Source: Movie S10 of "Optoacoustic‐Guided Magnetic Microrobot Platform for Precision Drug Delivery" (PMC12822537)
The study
The authors make magnetic nanoparticles of about 200 nm (hard-magnetic FePt core, drug-carrying ZIF-8 shell, PEG coating), used in swarms as a "magnetic microrobot platform" (MMP). They test magnetic steering, drug release and imaging in vitro, in pig tissue and in living mice.

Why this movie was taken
It belongs to the in vivo tests. The mice were anaesthetised female athymic nude mice; MMP (1 mg/mL in PBS, 1 mL) was injected through the tail vein and the optoacoustic probe was placed over the tail. A rotating magnetic field could be applied from outside. Optoacoustic imaging turns absorbed laser pulses into ultrasound; the in vivo setup used a 512-element spherical array, 800 nm light and 100 volumes per second. Views are maximum intensity projections of 3D data. Orange colormap: the optoacoustic image, in which blood also absorbs. Green colormap, where overlaid: the differential (background-subtracted) image, meant to show MMP. The movie opens with a title card; a label reads "Tail vessel". Playback speed and scale are not stated.

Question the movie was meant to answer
Can MMP signal be told apart from blood in the tail, and how, if at all, does it move with and without the magnetic field?

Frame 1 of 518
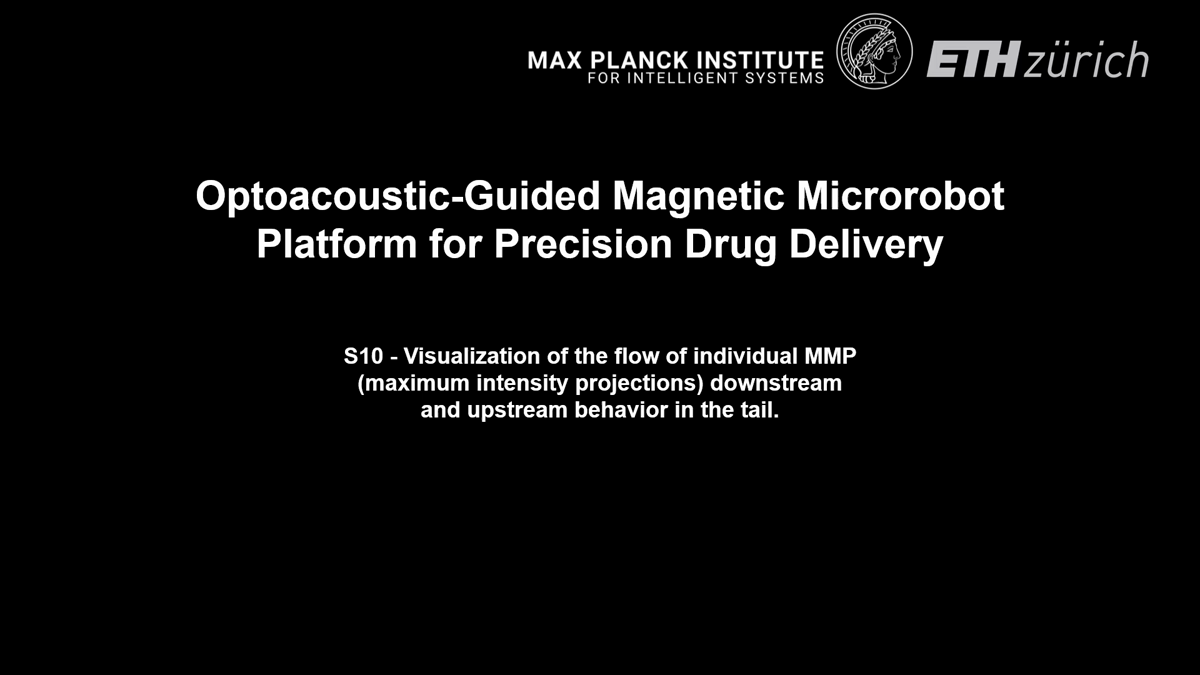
The system is the circulation of an anaesthetised mouse's tail, with magnetic particles added to the blood. A mouse tail normally carries blood outward in a ventral artery and back toward the body in veins, chiefly the two lateral ones used for injection. Red cells make these vessels visible because their haemoglobin absorbs the laser pulses; near 800 nm its oxygenated and deoxygenated forms absorb almost equally, so brightness should say little about oxygenation. The MMP must stand out against this blood. Its FePt core probably supplies most of its absorption and its magnetic torque, while PEG should limit clumping and protein binding. A single 200 nm particle is far below the usual resolution of such arrays, so any "individual" moving spot would more likely be a cluster.

The experiment asks whether subtracting the steady background isolates MMP, and whether it drifts with the blood or moves against it. In other work, rotating swarms roll along vessel walls, where drag is weakest; that could allow upstream travel here.

This frame is only the title card, promising "downstream and upstream behavior in the tail". No vessel, blood or MMP is visible yet, so the state of flow, particles and field is unknown.

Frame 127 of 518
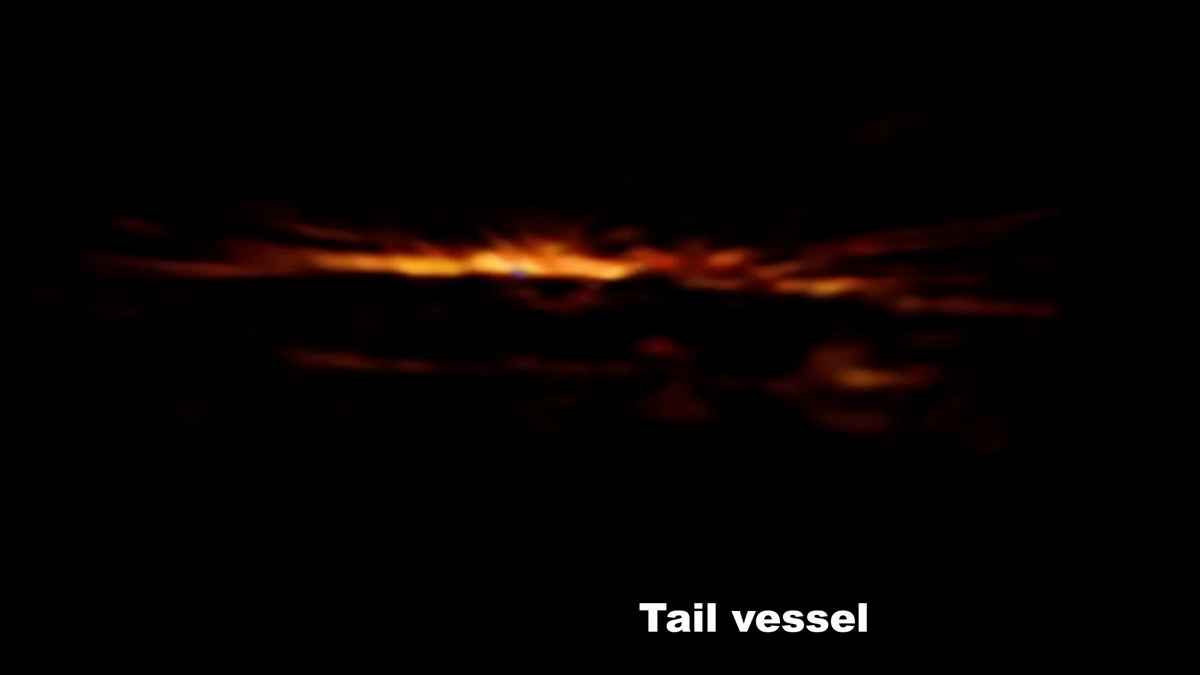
Blood is filling at least one long vessel in the tail, and it supplies the contrast expected before MMP can be picked out. Haemoglobin in packed red cells probably gives most of the continuous signal along the tail, since athymic nude mice usually have little skin pigment to compete at 800 nm. A fainter parallel line may be a second vessel, perhaps deeper, where tissue has weakened the light; an acoustic echo could look similar. The main vessel is brightest mid-length and patchy toward its ends, which probably reflects uneven illumination and detection rather than gaps in the blood column.

MMP cannot yet be told from blood, because both absorb and the differential overlay is not evident. One small, differently tinted spot on the vessel's edge could be a particle cluster or an added marker. This single view does not show flow direction, artery or vein, or whether the field is on.

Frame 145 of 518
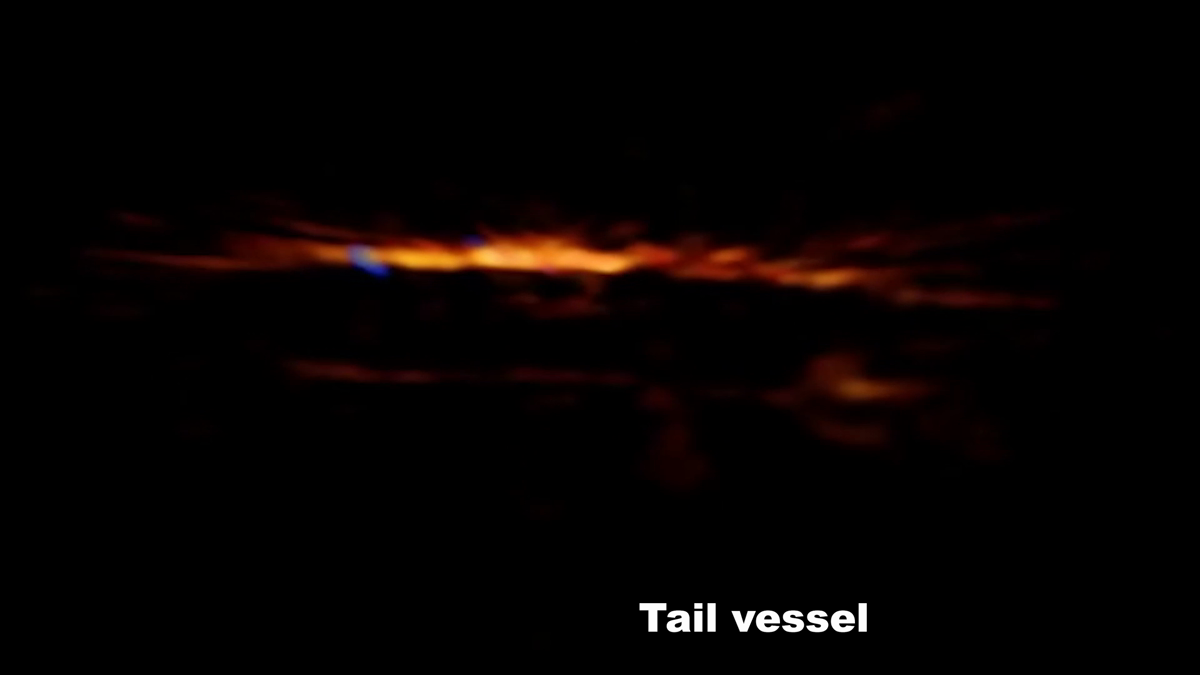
Particle clusters are probably now appearing against the tail's steady blood signal, and at least one lingers in the main vessel instead of being swept away. It stays on the vessel's flank, grows larger and stronger by this frame, and creeps only a short way toward the bright middle. The spot noted earlier mid-vessel drifts the same way before fading, while another on the opposite edge flickers almost in place; briefer ones come and go.

Such slow travel would fit clusters near the wall, where flow is slowest, or rolling there under a rotating field, but unstated playback speed prevents comparison with blood velocity. The growth could mean more particles gathering, or one cluster entering a better-detected position. The vessels separate slightly, probably from a turning view, which could add some apparent change.

I now read the earlier tinted spot as likely differential MMP signal, though its display differs from the description. Upstream, downstream and field state remain undetermined.

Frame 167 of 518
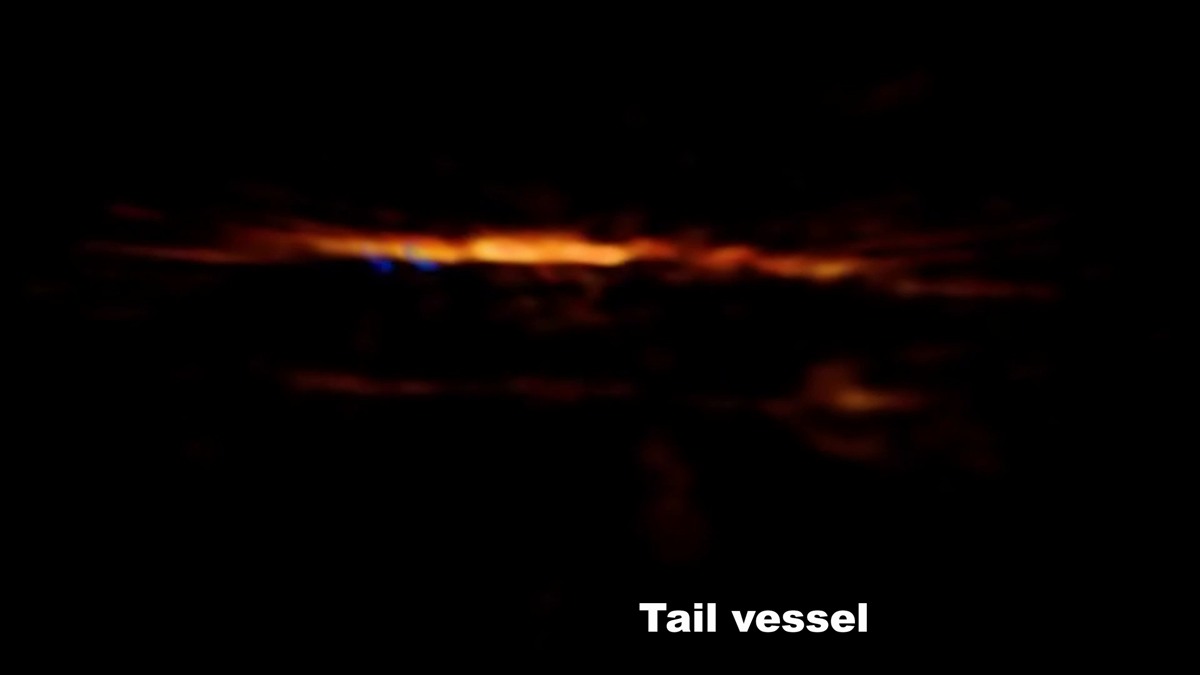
The MMP clusters keep travelling along the main vessel's lower flank, and all sustained movement is in one direction, toward its bright middle. The lingering cluster creeps, shrinks, then appears to shift farther in a short burst, while a weaker signal emerges behind it; by this frame two spots advance at nearly constant spacing. The leader may have broken loose or split, but it could also have faded as a neighbour became detectable.

Their matched pace suggests a shared driver, either slow near-wall blood flow or field-driven rolling. It also favours real particles over subtraction errors from a pulsing vessel edge, which should flicker in place. Two spots near the middle do just that, strengthening briefly and vanishing without a traceable path.

The shrinkage argues against the earlier growth being lasting accumulation. The blood pattern holds steady apart from the turning view. Without a known flow direction or field state, I cannot call this travel downstream or upstream.

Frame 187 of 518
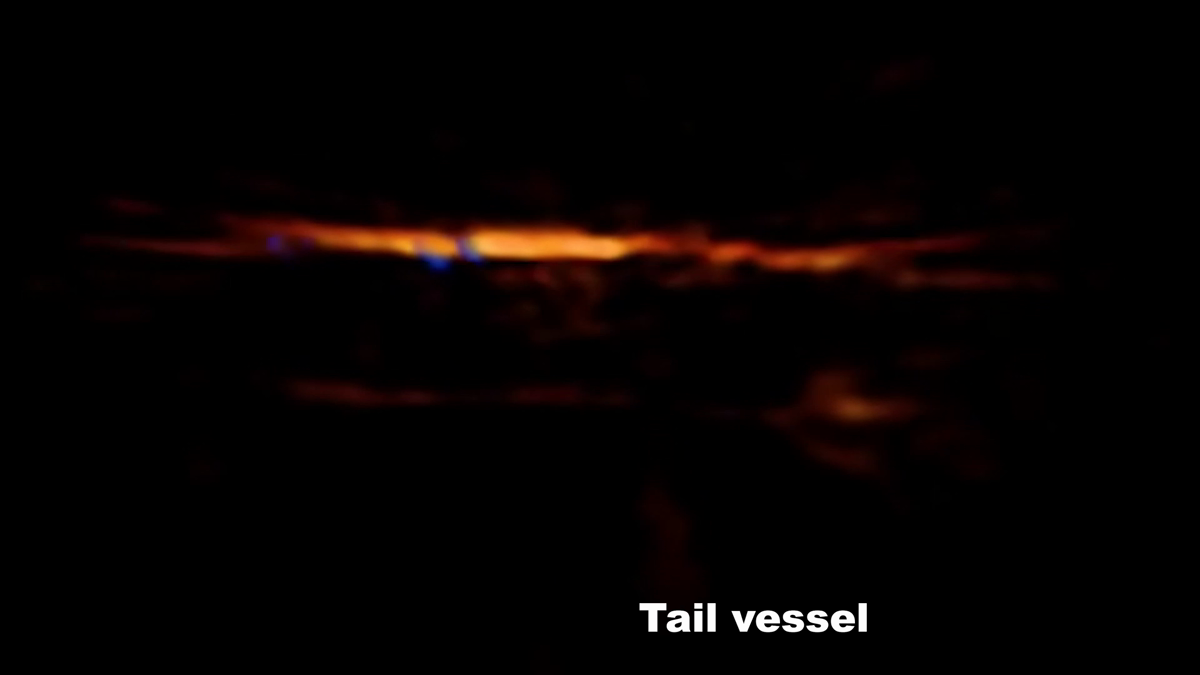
The MMP signal keeps moving along the main vessel, still in the same direction, and its leading spot has now reached the near end of the brightest blood-filled stretch. Its overall pace is fairly steady, and small irregularities are no larger than expected while neighbouring spots blur together. Steady carriage by blood or by a field therefore explains the motion without needing clusters to catch repeatedly on the wall.

The spacing hardly changes, and both spots dim early, flare together near the end and weaken again. That shared behaviour makes me less confident in my earlier reading of a leader breaking loose or splitting; the pair may be one cluster seen double by reconstruction or subtraction, or two held in a chain by magnetic attraction. The flare is too brief to mean more particles.

Far behind, a fainter signal, also apparently double, has just appeared, probably another cluster entering the detectable stretch. The blood signal stays steady, so flow direction and field state remain unknown.

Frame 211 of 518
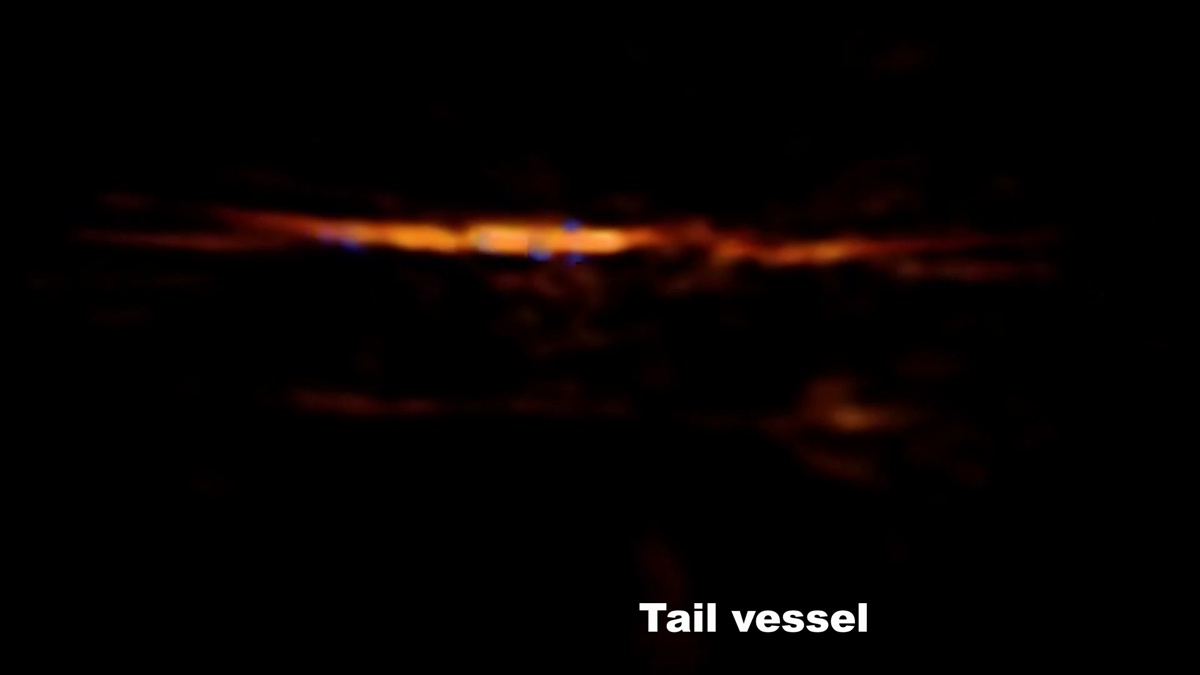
MMP clusters are now passing through the vessel's brightest blood-filled stretch, and a second group travels behind them in the same direction. The rear signal advances visibly, which strengthens the reading that it is another cluster. Having two separated groups moving one way along the vessel fits transport by blood, or a field acting on both.

The two groups cover nearly the same distance, so they probably share one speed here. An apparent leap of the front group at the end is better explained by a new spot lighting up ahead of the leader, which itself continues at its usual pace.

A third spot joins the pair at similar spacing, and the last signals include two on opposite edges of the vessel. Such regular spacing could mean several clusters, but it suits lobes formed around one source by reconstruction, with the centre partly hidden by bright blood. It weakens my wall-rolling idea, because an edge position may not be the particles' true place in the lumen. Flow direction and field state remain unknown.

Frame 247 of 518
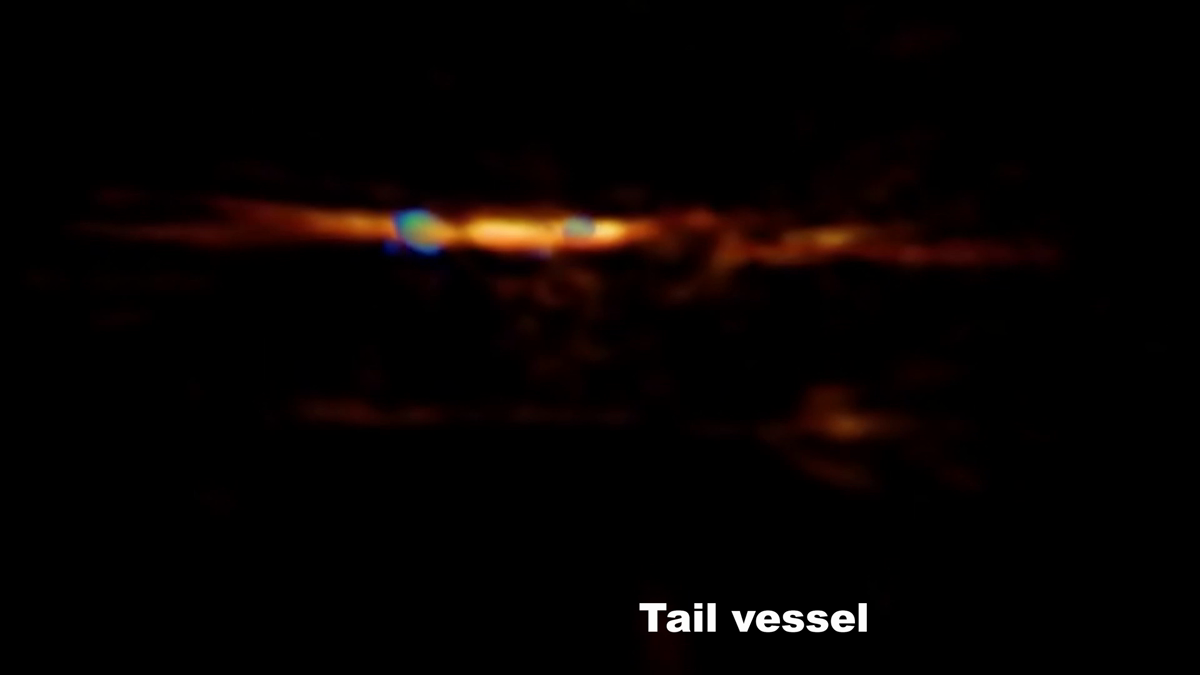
The rear MMP group is now the clearest particle signal in the tail, gliding steadily along the main vessel in the same direction as before. It strengthens and condenses until it spans most of the lumen's width, and its display approaches the described differential overlay. More particles could be gathering in it, but moving into better illuminated vessel would also brighten it.

Its even pace fits continuous transport by blood or field. The leading signals fade almost completely, then one reappears inside the lumen little beyond where it was, so the gap narrows. Those particles may have slowed near the far end of the bright stretch, or a later cluster may have become detectable there.

A small satellite lies ahead of the rear cluster, then behind it. This suggests a reconstruction or subtraction lobe, so I would no longer count each paired spot as a cluster. Flow direction and field state remain unknown.

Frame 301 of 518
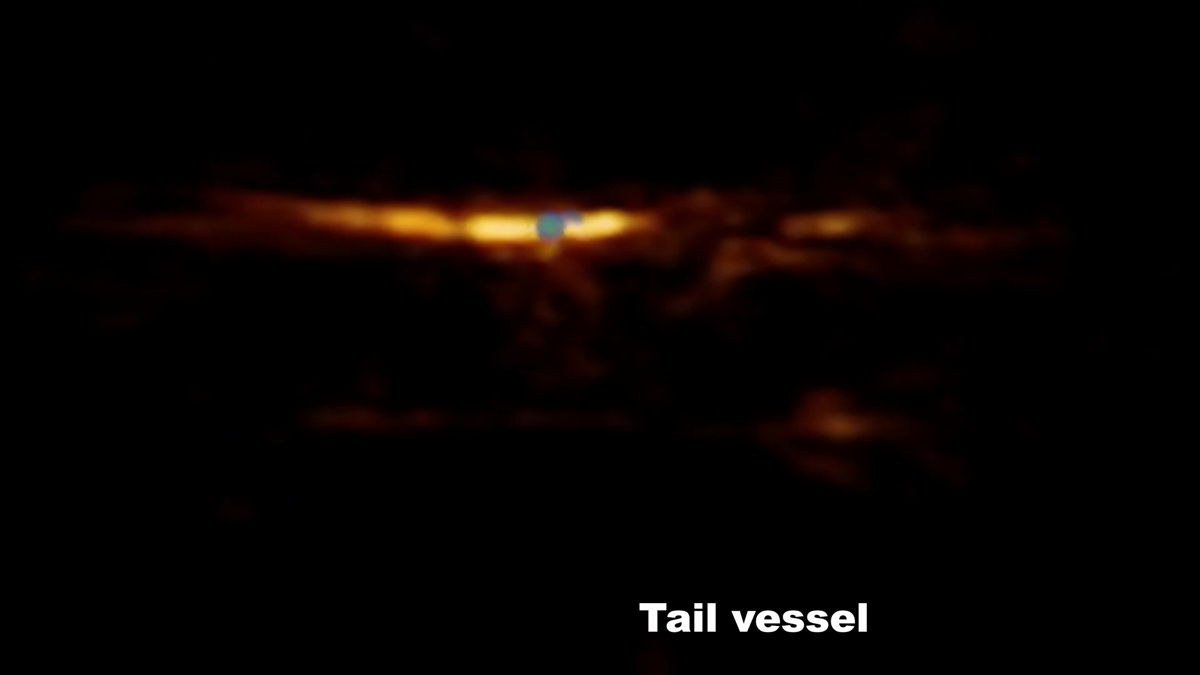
The rear MMP cluster moves steadily through the vessel's brightest blood-filled stretch and gains on the one ahead, covering roughly three times its distance before the leader fades at the far end. The two groups had moved at similar speeds earlier, so the gap closes because the leader slows as it nears the end of the stretch. There the blood column dims and runs into a less orderly part of the vessel pattern; a branch, weaker flow or wall contact could hold the particles back. Travel into depth could also shorten the path we see.

The rear cluster's signal peaks just before the brightest stretch, then shrinks inside it. That weakens my suggestion that better illumination caused its growth. Particles may be dispersing, or strong blood signal may mask them. Weak spots on both sides of it, including one travelling just ahead, keep a similar distance from it and are more likely reconstruction or subtraction lobes than leaked particles or extra clusters.

No MMP signal reverses. The leader's disappearance could mean departure or lost detectability, and blood direction and field state remain unknown.

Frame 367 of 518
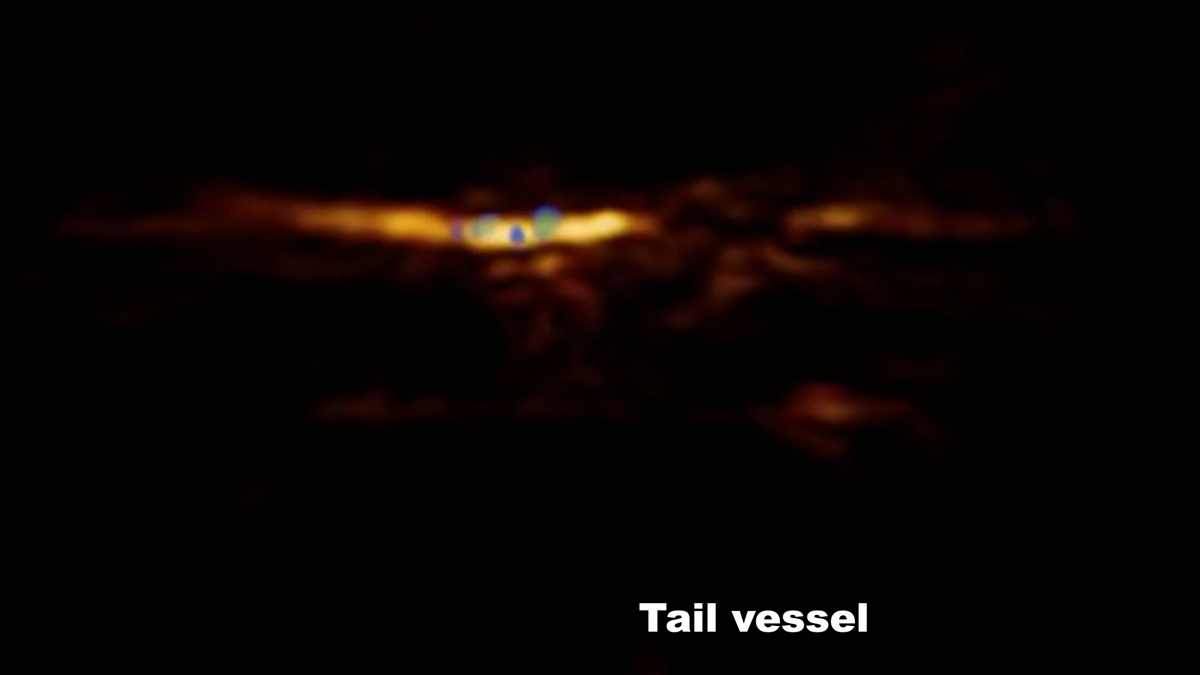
MMP signal now runs back the way earlier clusters came, the first sign of the promised upstream behaviour, but no cluster is seen to turn round. The former rear cluster creeps on, slows almost to a stop near the far end of the brightest blood-filled stretch and fades. The earlier leader slowed there too, which points to a local cause such as a branch, weaker flow or wall contact. After several almost empty images, strong signals appear along the stretch all at once at frame 333. Carriage along the vessel would bring them in one after another, so they were either present but undetected, or the overlay resumes from another moment of the recording.

From their appearance the two strong clusters both step back at about the same pace. The blood signal shows no matching shift, so a turning view is an unlikely cause. If the earlier travel was carried by blood, this is upstream motion, perhaps driven by a rotating field rolling clusters along the wall. A reversal of venous flow could look similar, and no field cue is shown.

Smaller spots ahead of and between the strong ones keep nearly the spacing seen around earlier clusters, so they are probably lobes of fewer sources.

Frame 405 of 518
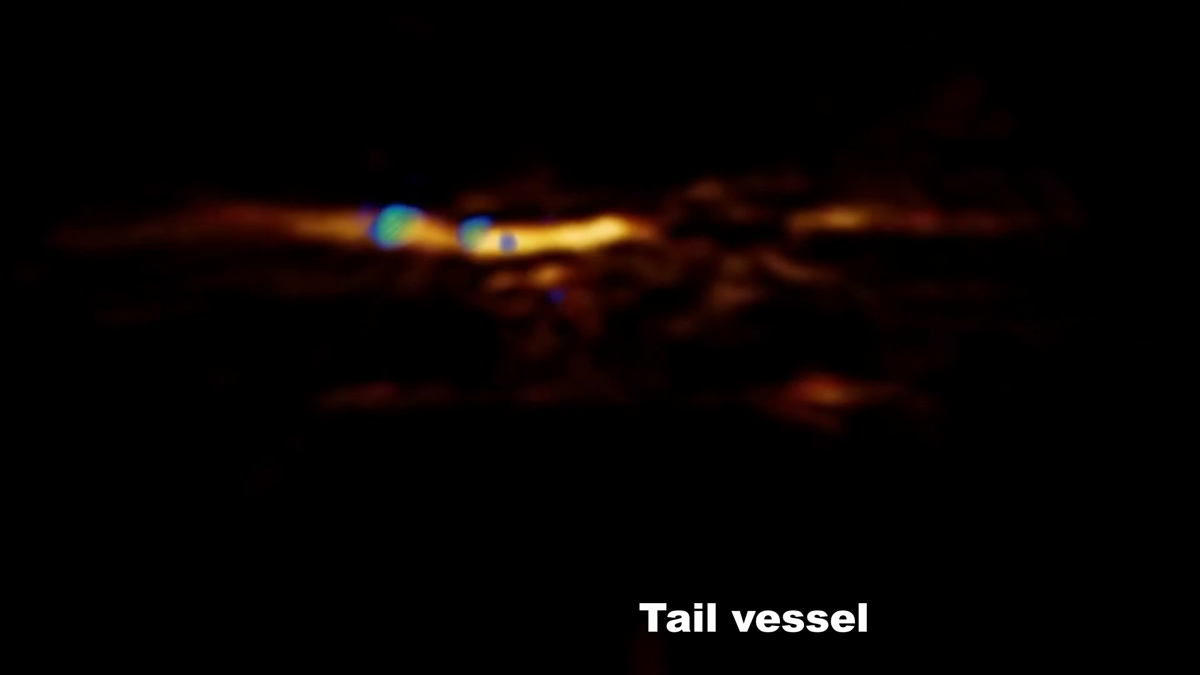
The MMP's backward travel now looks real. One dominant cluster retreats along the main vessel, leaves the brightest blood-filled stretch and returns toward where the earlier clusters came from. Its nearly continuous track makes swapped identities unlikely, and blood landmarks hold nearly still along the vessel, so the turning view cannot explain it.

A second cluster retreats behind it, covering about three quarters of its distance. Their signals almost join, the second is lost for a moment, and it then reappears on its own line of travel. A merger is therefore unlikely; it was probably masked or below the display threshold. The leader speeds up and strengthens once outside the bright stretch. The earlier rear cluster also peaked in this approach stretch and shrank inside the bright one, so masking by strong blood signal now seems likelier than dispersal.

A shared driver is simplest: a field moving clusters against the flow, or reversed flow itself. A faint spot outside the main vessel drifts the same way at about half the leader's pace. It may be MMP in a neighbouring vessel or an echo of the main train, and its movement argues against particles lodged in tissue after leaking. Field state remains unshown.

